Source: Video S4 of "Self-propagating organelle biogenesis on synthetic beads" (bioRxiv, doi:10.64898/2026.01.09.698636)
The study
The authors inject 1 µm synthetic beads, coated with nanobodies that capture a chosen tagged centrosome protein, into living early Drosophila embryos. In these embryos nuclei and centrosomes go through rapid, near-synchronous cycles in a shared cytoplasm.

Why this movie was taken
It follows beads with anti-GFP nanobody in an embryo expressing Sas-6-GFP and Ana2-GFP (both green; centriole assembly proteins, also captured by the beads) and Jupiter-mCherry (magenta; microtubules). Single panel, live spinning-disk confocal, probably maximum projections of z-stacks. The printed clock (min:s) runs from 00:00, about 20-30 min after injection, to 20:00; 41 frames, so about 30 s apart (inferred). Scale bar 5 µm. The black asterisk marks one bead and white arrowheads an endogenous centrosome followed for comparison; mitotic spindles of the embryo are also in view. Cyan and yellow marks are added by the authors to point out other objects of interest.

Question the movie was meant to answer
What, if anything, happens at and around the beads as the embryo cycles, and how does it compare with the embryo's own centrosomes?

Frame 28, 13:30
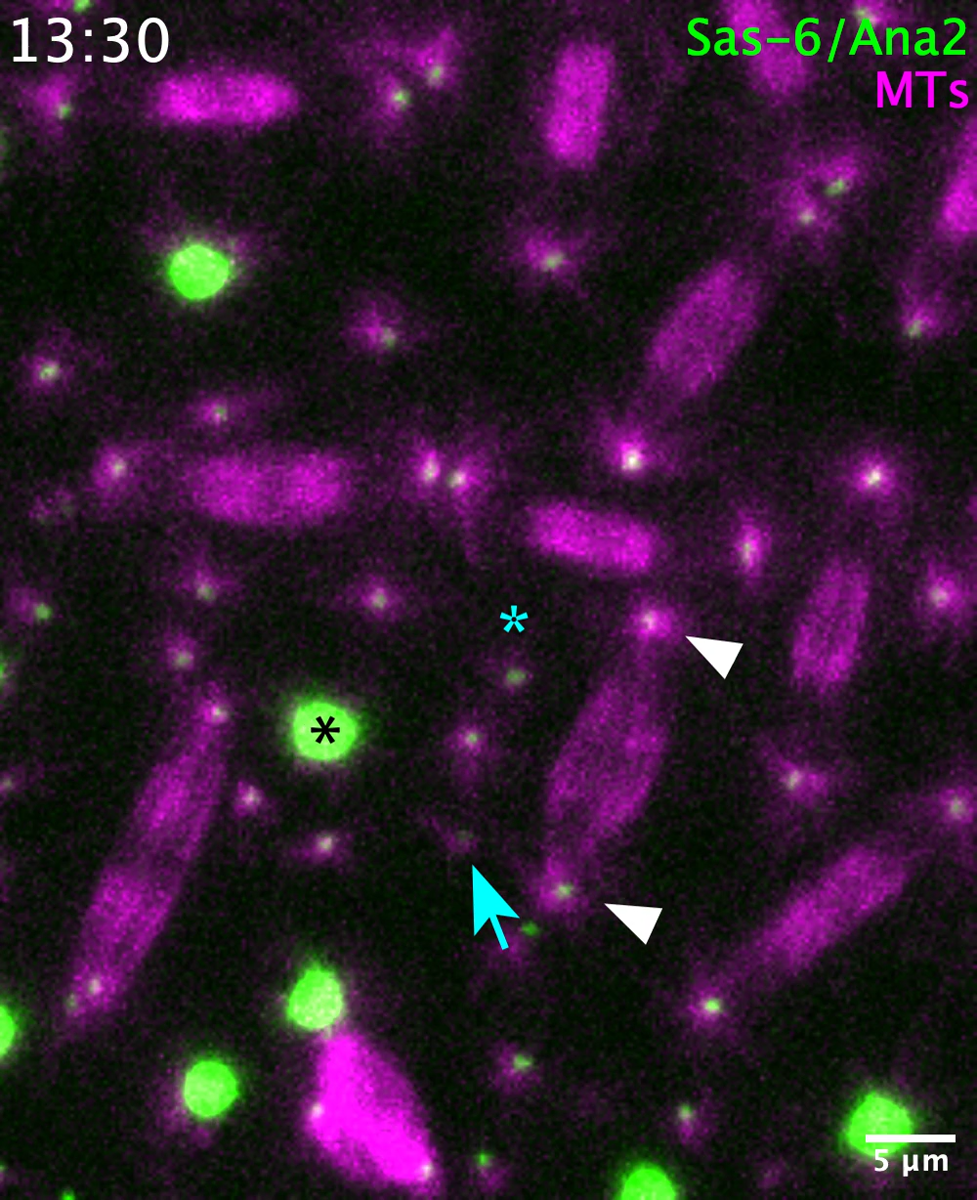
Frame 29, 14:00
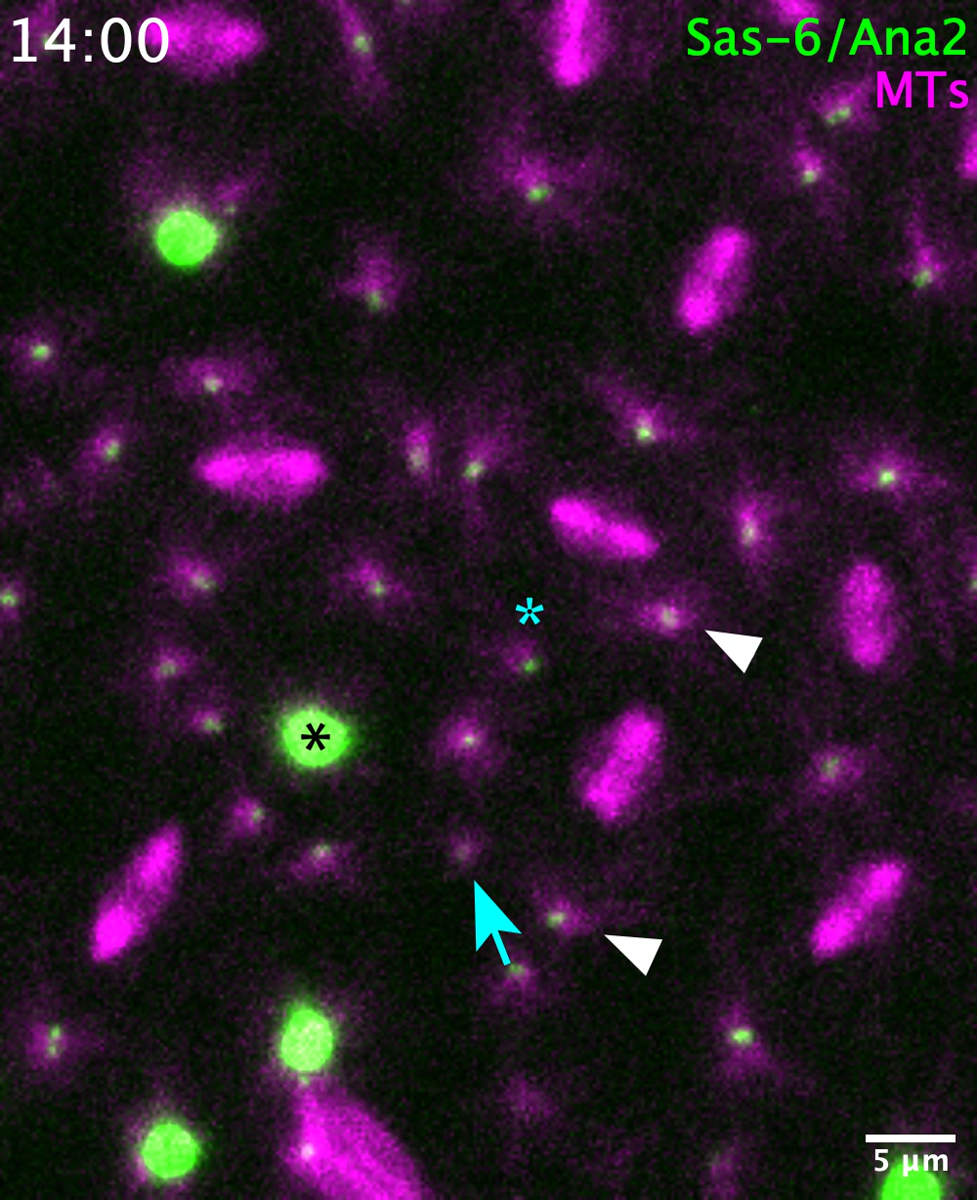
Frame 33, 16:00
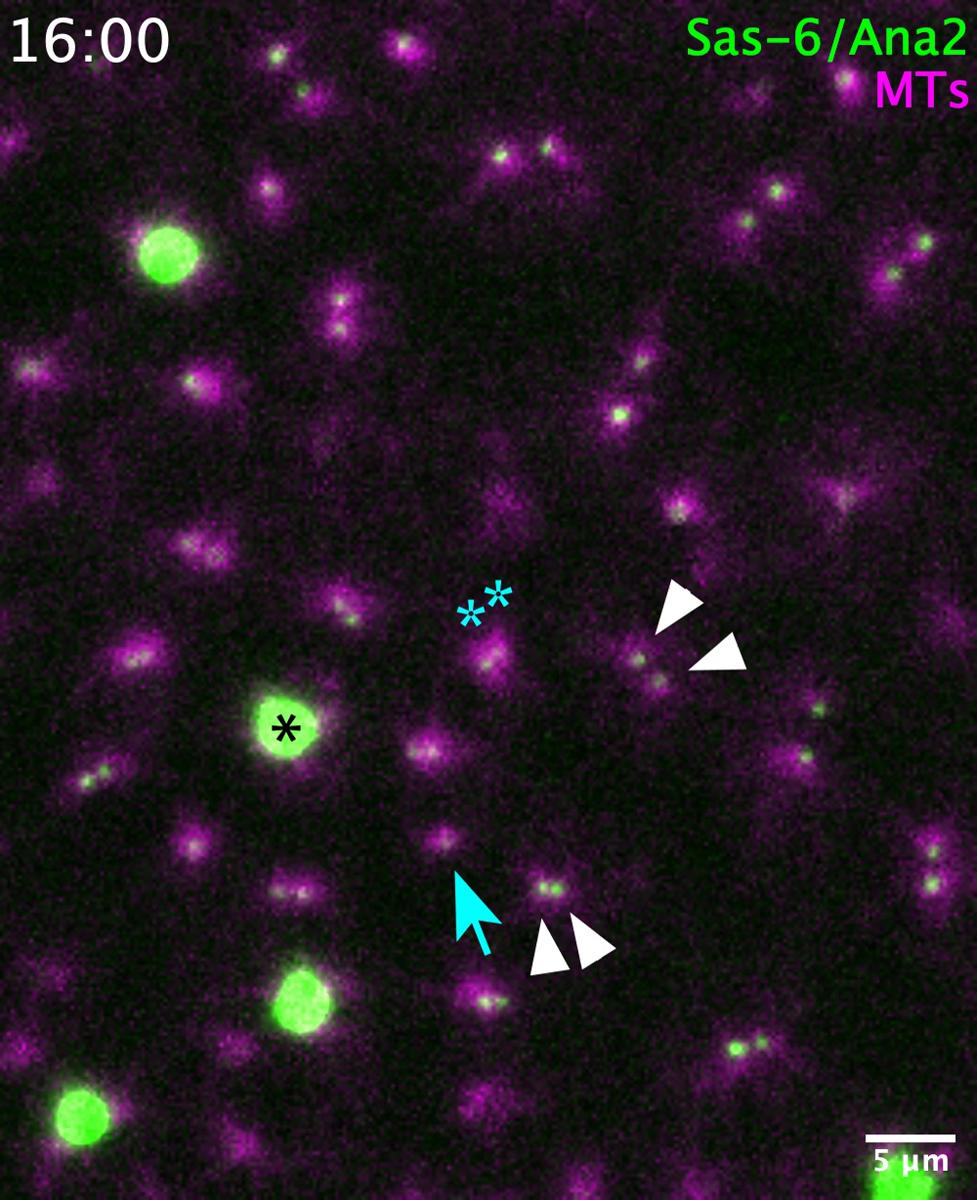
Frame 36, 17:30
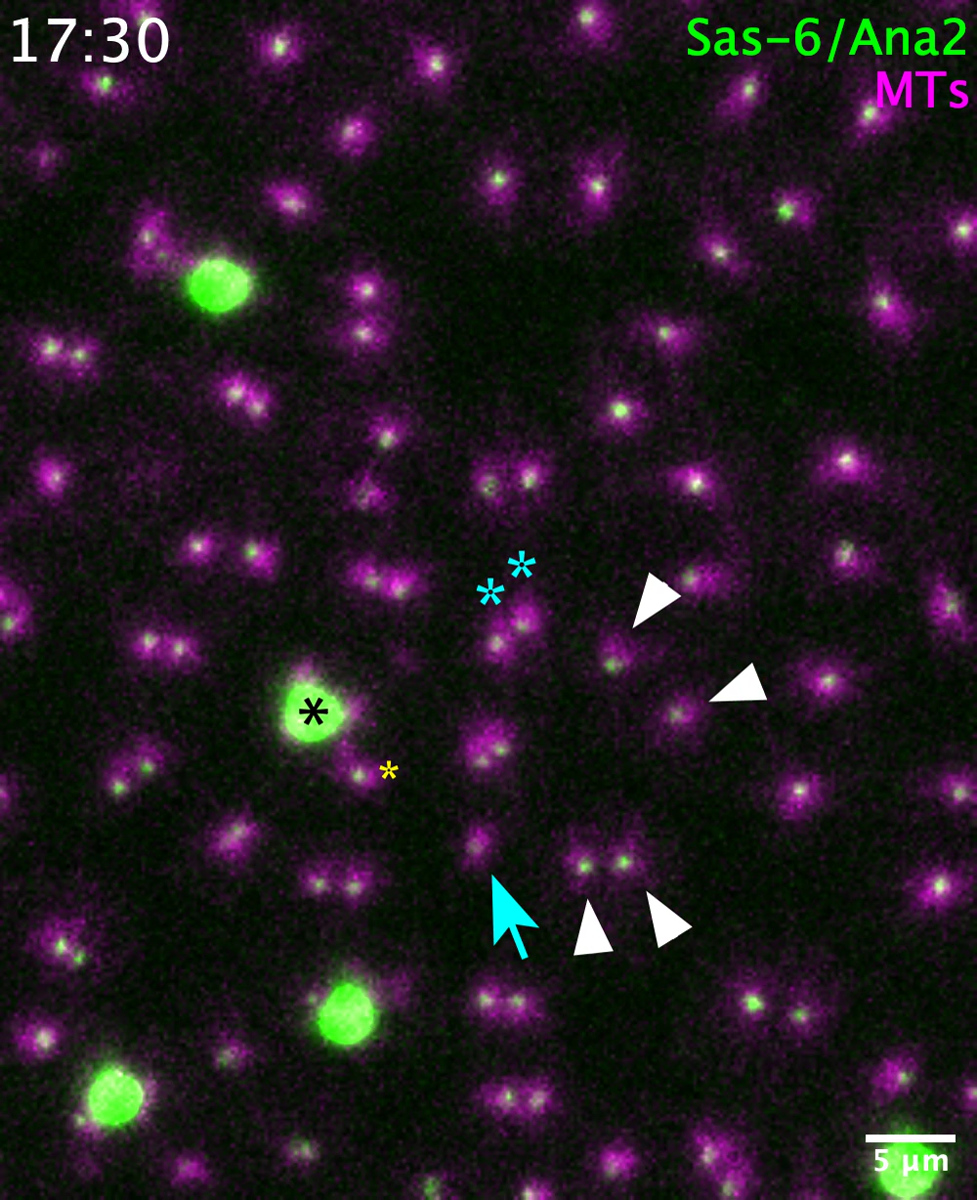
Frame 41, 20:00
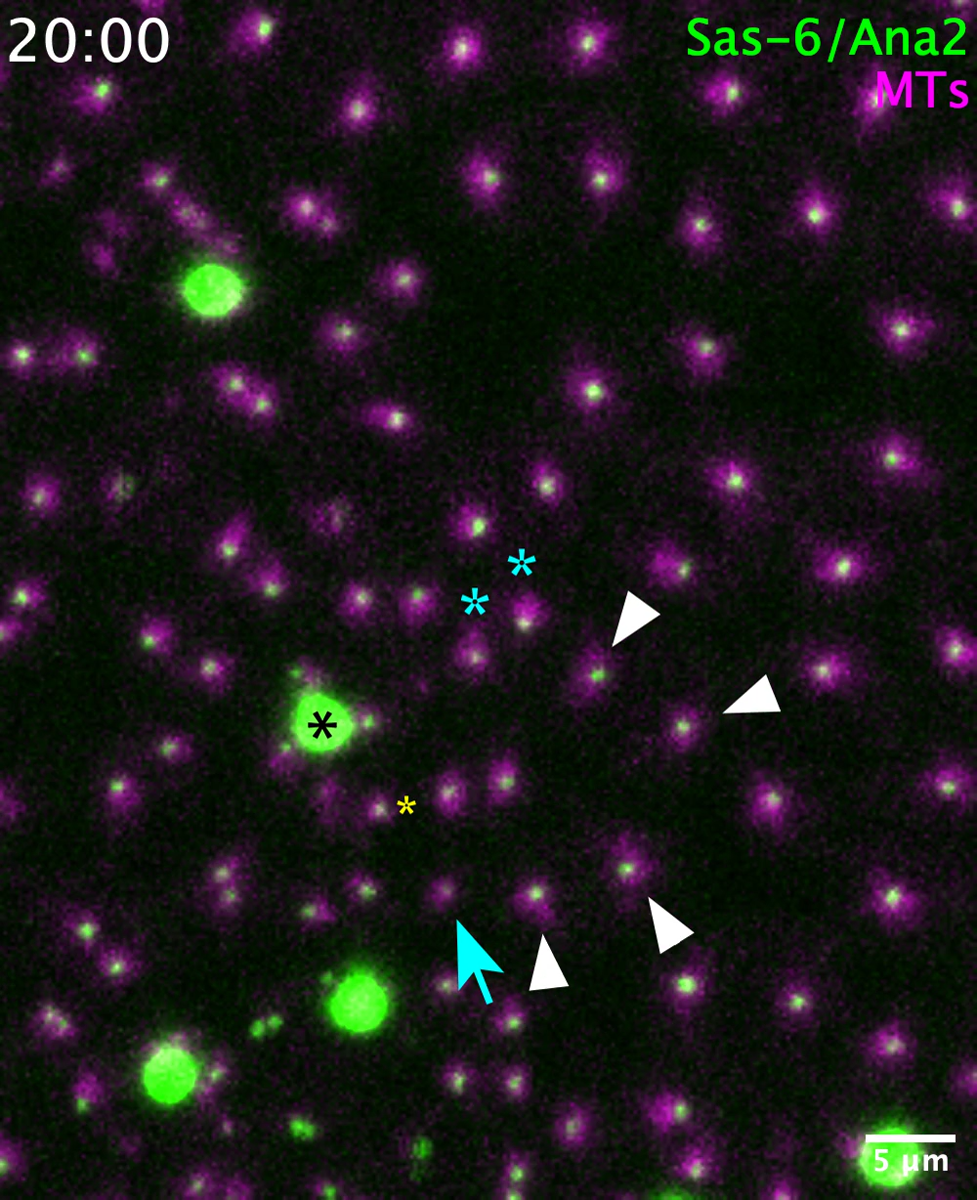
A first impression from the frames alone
Sas-6/Ana2 particles brighten, double and shed microtubules next to the site of the abnormal spindle. Seen: one focus has a dot with Jupiter at 17:00-17:30. At 18:00 the dot is brighter and the Jupiter sits to one side. By 18:30 Jupiter is almost gone, and by 20:00 there are two bright dots. At least one more such particle appears just below the lower bead. Organisers elsewhere keep Jupiter through the same minutes, so this is not a cell-cycle effect across the whole field. Established: in fly syncytial embryos, faulty or damaged mitoses can trigger Chk2-dependent centrosome inactivation and nuclear fallout. Inference: these could be centrosomes or bead-derived organisers switched off locally after the faulty mitosis, with cartwheel protein uncoupled from pericentriolar material. They are bright and doubling while microtubule-poor, which is unusual. A change of focal depth or newly shed coat aggregates could also explain it.

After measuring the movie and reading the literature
Failed three-poled spindles leave microtubule-poor centrosomes
In four of four movies long enough to follow it, about two to four minutes after a three-poled spindle collapsed in a bead-injected fly embryo, particles at the site had lost most of their microtubule signal while keeping centriole proteins, and organisers elsewhere stayed active.

What cannot be tested comes first: no movie has a z-stack or marks DNA, pericentriolar material or Chk2. The loss of microtubule signal is seen; its cause is not.

In S4 a bead coated with Sas-6 and Ana2 became the third pole of a spindle that never elongated and shrank away after its neighbours had finished. Following the bead as a fixed point, one later particle fits the left pole, one was a dot at the bead's underside, and a third fits the right pole by position only. The tracing is inferred across a few poorly focused frames.

At first these particles carried microtubules like any other. Between 17:00 and 18:30 they lost them: Jupiter relative to green fell from 2.1-2.3 to 0.4-0.5 in the two tracked, while the field's median Jupiter did not change. At 20:00, 5 of 9 particles around the site were low and 0 of 63 elsewhere; four neighbours inside the same circle were normal, so this is not a uniform dead zone. My earlier outside count was wrong, because the authors' cyan marks had been counted as particles. The pole bead lost 58% of its microtubule shell, three others 23-34%. The particles are not exceptionally bright, and their doubling looks like ordinary centriole separation.

One failed spindle could be followed in each of four movies, and all four show the change. S6 is strong in extent (7 of 7 against 1 of 29) but moderate in depth: only 1 of 7 passes a stricter cut. S5 is mixed, 1-4 low of 4-9 near the site against 0-1 of 24-28 outside. S3 is by eye. S8 and S9 end too early. Two contacted spindles that resolved left no low particles nearby.

The best explanation is local centrosome inactivation after a failed mitosis, part of the known way fly embryos discard damaged nuclei. The nearest paper I opened links this to Chk2 in fixed mof embryos. What is left as new is the live timing, and that bead-made particles are included. That beads obey it, even without being a pole, rests on one bead per movie. Focus, or a local lag in the cell cycle, is not excluded, and Figure S2 contains some bare-looking green pairs of unknown history.

The source paper does not discuss this in the passages found. Figure 3 says bead and particle poles look like centrosome poles, with stills ending at 03:00; Figure S3's last panel contains the bare dots unlabelled; Figures 2 and S8 do not show the outcome.

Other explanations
1. Focal depth or colour-dependent focus (12%): would explain faint green in f31-33. Against: later green is sharp and at or above field level with Jupiter 35 versus 86. Depth not verified.
2. Local cell-cycle phase shift after the delayed mitosis (10%): bead and particle arrays shorten in mitosis (Fig S8). Field Jupiter is flat, but a local lag is not excluded.
3. Loss of the nucleus alone, no damage signal (15%): most free particles without a nucleus keep Jupiter, 0 of 63 low outside the site, so being nucleus-free is not sufficient.
4. Shed coat clumps or Sas-6/Ana2 aggregates (<5%): traced particles carried Jupiter first and split into pairs.
5. Injection or light injury (<5%): would not follow failed spindles in four movies.

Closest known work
Nearest opened: PMC3566930, fly mof embryos with Chk2-linked centrosome inactivation, nuclear fallout and free centrosomes, fallout reduced by mnk. Same: failed mitoses leave nucleus-free centrosomes judged inactive. Left as new: live timing of the loss (2-4 min after collapse, 4 movies), centriole proteins kept while microtubules fall, and the response reaching bead-made particles and probably one pole bead.
From memory, not opened: Sibon 2000, Takada 2003 (Chk2-dependent centrosome inactivation).
Abstract openings only: PMC7328145 (Sas-6/Ana2 particles organise microtubules), PMC13197460 (heat, mitotic failure, nuclear loss), PMC9910410 (de novo asters join spindles); none read for inactivation.

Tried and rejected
Spot finding without masking drawn marks counted cyan asterisks as low-Jupiter particles; redone with masks, which removed all 9 outside 'hits'. Spot-ratio list with very dim spots was noisy. R1 control track jumped to a drawn arrow in f40-41 and was dropped. 'Unusually bright' rejected: green 65 versus 53. Re-duplication rejected: the pairs look like ordinary separation. Bleaching rejected: field Jupiter flat. A uniform inactive zone rejected in S4 (4 of 9 normal). Strict 0.4 threshold fails in S6 (1 of 7). S5 counts are mixed.

